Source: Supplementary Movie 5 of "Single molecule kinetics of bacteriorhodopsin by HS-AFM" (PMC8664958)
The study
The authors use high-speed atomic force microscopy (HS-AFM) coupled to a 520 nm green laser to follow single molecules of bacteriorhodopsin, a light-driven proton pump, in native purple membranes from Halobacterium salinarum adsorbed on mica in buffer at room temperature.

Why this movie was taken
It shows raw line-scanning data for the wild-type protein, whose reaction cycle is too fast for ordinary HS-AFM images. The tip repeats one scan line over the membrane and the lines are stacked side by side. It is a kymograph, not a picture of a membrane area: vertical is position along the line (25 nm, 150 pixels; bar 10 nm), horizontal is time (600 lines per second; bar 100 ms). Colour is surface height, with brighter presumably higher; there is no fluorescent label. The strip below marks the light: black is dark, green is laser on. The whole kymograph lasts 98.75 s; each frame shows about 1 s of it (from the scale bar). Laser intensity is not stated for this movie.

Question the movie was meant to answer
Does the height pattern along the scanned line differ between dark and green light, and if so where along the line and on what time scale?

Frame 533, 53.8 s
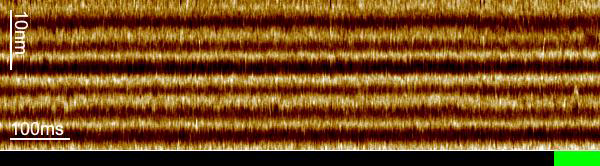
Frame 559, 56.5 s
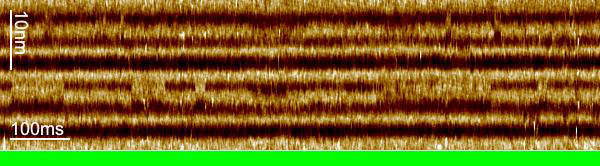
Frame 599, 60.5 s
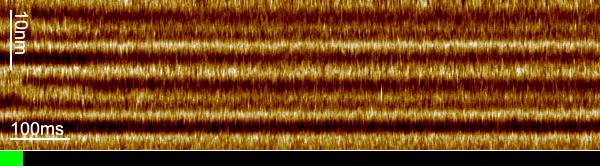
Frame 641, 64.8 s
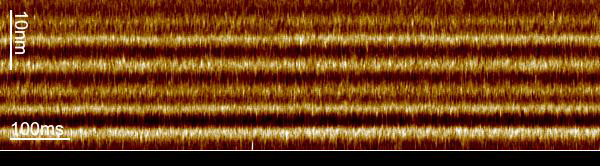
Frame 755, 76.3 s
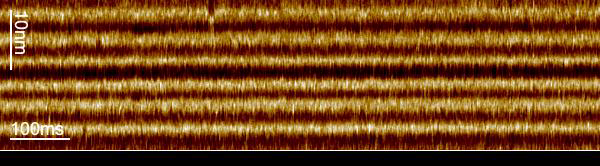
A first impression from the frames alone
Two bacteriorhodopsin sites under the same light differ in open time as well as jump size. Frames and notes: in both later light periods the later repeat makes full jumps averaging about 50-60 ms, while its counterpart makes partial moves averaging about 12-14 ms. A tilted tip path should shrink the apparent jump, but should not by itself shorten it about four-fold. Established: the bulk wild-type photocycle is roughly 10 ms, so the short site looks like the normal gate and the long site looks held open. Inference: the tip may prolong the open state where it crosses helices E-F directly; alternatively, there are two kinetic modes set by lipid or trimer environment. The scan line has probably changed rows between the two light periods, so a fixed odd molecule is less likely.

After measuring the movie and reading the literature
Some proton pumps seem to stay open longer
In two of three light periods, one spot in a bacteriorhodopsin membrane stayed open about 40 ms per event while a matching spot 11 nm away stayed open about 13 ms; weak signal does not explain this, but the cause is untested.

The controls that would settle the cause, changing tip force and stepping the scan line over the same molecules, cannot be run on this movie. What follows shows a difference, not its mechanism.

Bacteriorhodopsin opens a gate on its inner face in each light-driven cycle by swinging the E-F loop outward. Two places about one lattice repeat apart (10.7-10.8 nm) on the scanned line jump repeatedly in green light. In two of three light periods the lower place stays open 42.2 and 40.5 ms on average and the upper 15.4 and 12.3 ms; in the first period both average 39.1 ms. The pooled ratio is 3.05 (CI 2.4-3.8), smaller than the first reader's figure.

This is not lost contrast. Degrading the long trace did not fragment it, and its event sequence placed in the weak site's noise returned 40 ms. In the dark the detector fires rarely and only for 5 ms or less. 'Partial' is half right: the loop leaves its closed position almost as fully at both places, but its arrival is less visible at the upper one.

Does the tip hold the gate open where it crosses the loop directly? Three measurements speak against a simple version. In period one the upper place had a similar partial contour yet stayed open 39 ms, and one fixed template gives 38.5 ms there but 11-12 ms later. Falling jump size in that period did not shorten dwell. Before an abrupt change at about 17.8 s, the lower place showed reduced jumps and still averaged 41.8 ms (n=11). But the upper place averaged only 25.0 ms then (n=9), all three fully contoured records are long, two of three partial ones are short, and two long records had a window near 20 ms. Six records cannot exclude a tip or contour effect. Lateral tracking suggests different molecules in each period (inference).

The paper measures only the long site of what appears to be the third period (Fig. 2a,b). Its pooled value is printed as 18.9 ms, although the plotted curve falls to 1/e near 42 ms by eye; its overall value is 13.2 ms. So the long site is not obviously 'held open'. Individual protomer behaviour is shown for the D96N mutant, not for wild type; a GltPh study by the same method found unequal protomers.

Best reading, about 50%: the sites differ in apparent closing rate for a molecular or local reason. A tip effect (22%) and a neighbour-driven motion at the short site (17%) remain open.

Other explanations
1. Threshold or noise fragmentation: rejected. Under 3%.

2. Tip position or force changes open time (first reader's first idea). For: all 3 fully contoured records are long and 2 of 3 partial ones short; P1 upper was shorter before the line change (n=9). Against: P1 upper partial but long; P1 lower long at reduced amplitude before the change (n=11); falling gain in P1 without shorter dwell. Force untested. About 22%.

3. Short site reports another motion (neighbour in the trefoil, or an intermediate loop position). For: smaller open-position gain. Against: near-full closed-position loss. Untested. About 17%.

4. Long events are merged back-to-back openings. Closed gaps under 10 ms are 8-25% of all, most in P2 lower; gaps under about 3 ms would be missed. A single exponential fits. About 5%.

5. Position along the scan line: P1 upper drifted to within about 5 px of the P2 upper row and stayed long. About 3%.

Ordinary side: the long site is typical of this dataset. It is the trace in Fig. 2a,b, and the Fig. 2d curve falls to 1/e at about 42 ms by eye, against the printed 18.9 ms. The short site matches the general 13.2 ms.

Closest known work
PMC8664958 (source, opened; nearest): same recording. It reports pooled wild-type dwells, D96N protomer differences and a slow minority at acid pH. Left as new: two simultaneously recorded wild-type sites differ threefold in open dwell in 2 of 3 periods, and contrast does not explain it.

PMC7538599 (opened): same line-scan method on GltPh; active and silent protomers and multi-component dwells, hypothetically from lipids, packing or sub-states. Same kind of heterogeneity, different protein.

Abstract or search opening only, not opened: PMC7496922 (HS-AFM tip can disrupt weakly held binding), PMC9278134 (simulation: lipids tune bR trimer dynamics), PMC8949607 (bR photoreaction pathways by NMR).

Searches 31-33 and 35-37 found no report of two wild-type bR sites with different open dwell on one line; they cover only titles and abstracts in open PMC.

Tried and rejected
Noise degradation and grafting; row-based traces; dark control; two-exponential fits, no gain; coupling between the two sites, none beyond shifted nulls; other bands, separation too poor; Movie 4 occupancy, noise-limited; within-record change of dwell, none significant. Opening rate: upper closed dwell longer in P2 (137 vs 73 ms, p=0.008) but not clearly in P3 (120 vs 95, p=0.17) or P1 (p=0.21), so a consistent opening-rate difference is not claimed. First combined analysis returned no output and was rerun in parts. The first 2 s of P1 were left out of the main figures and analysed separately.

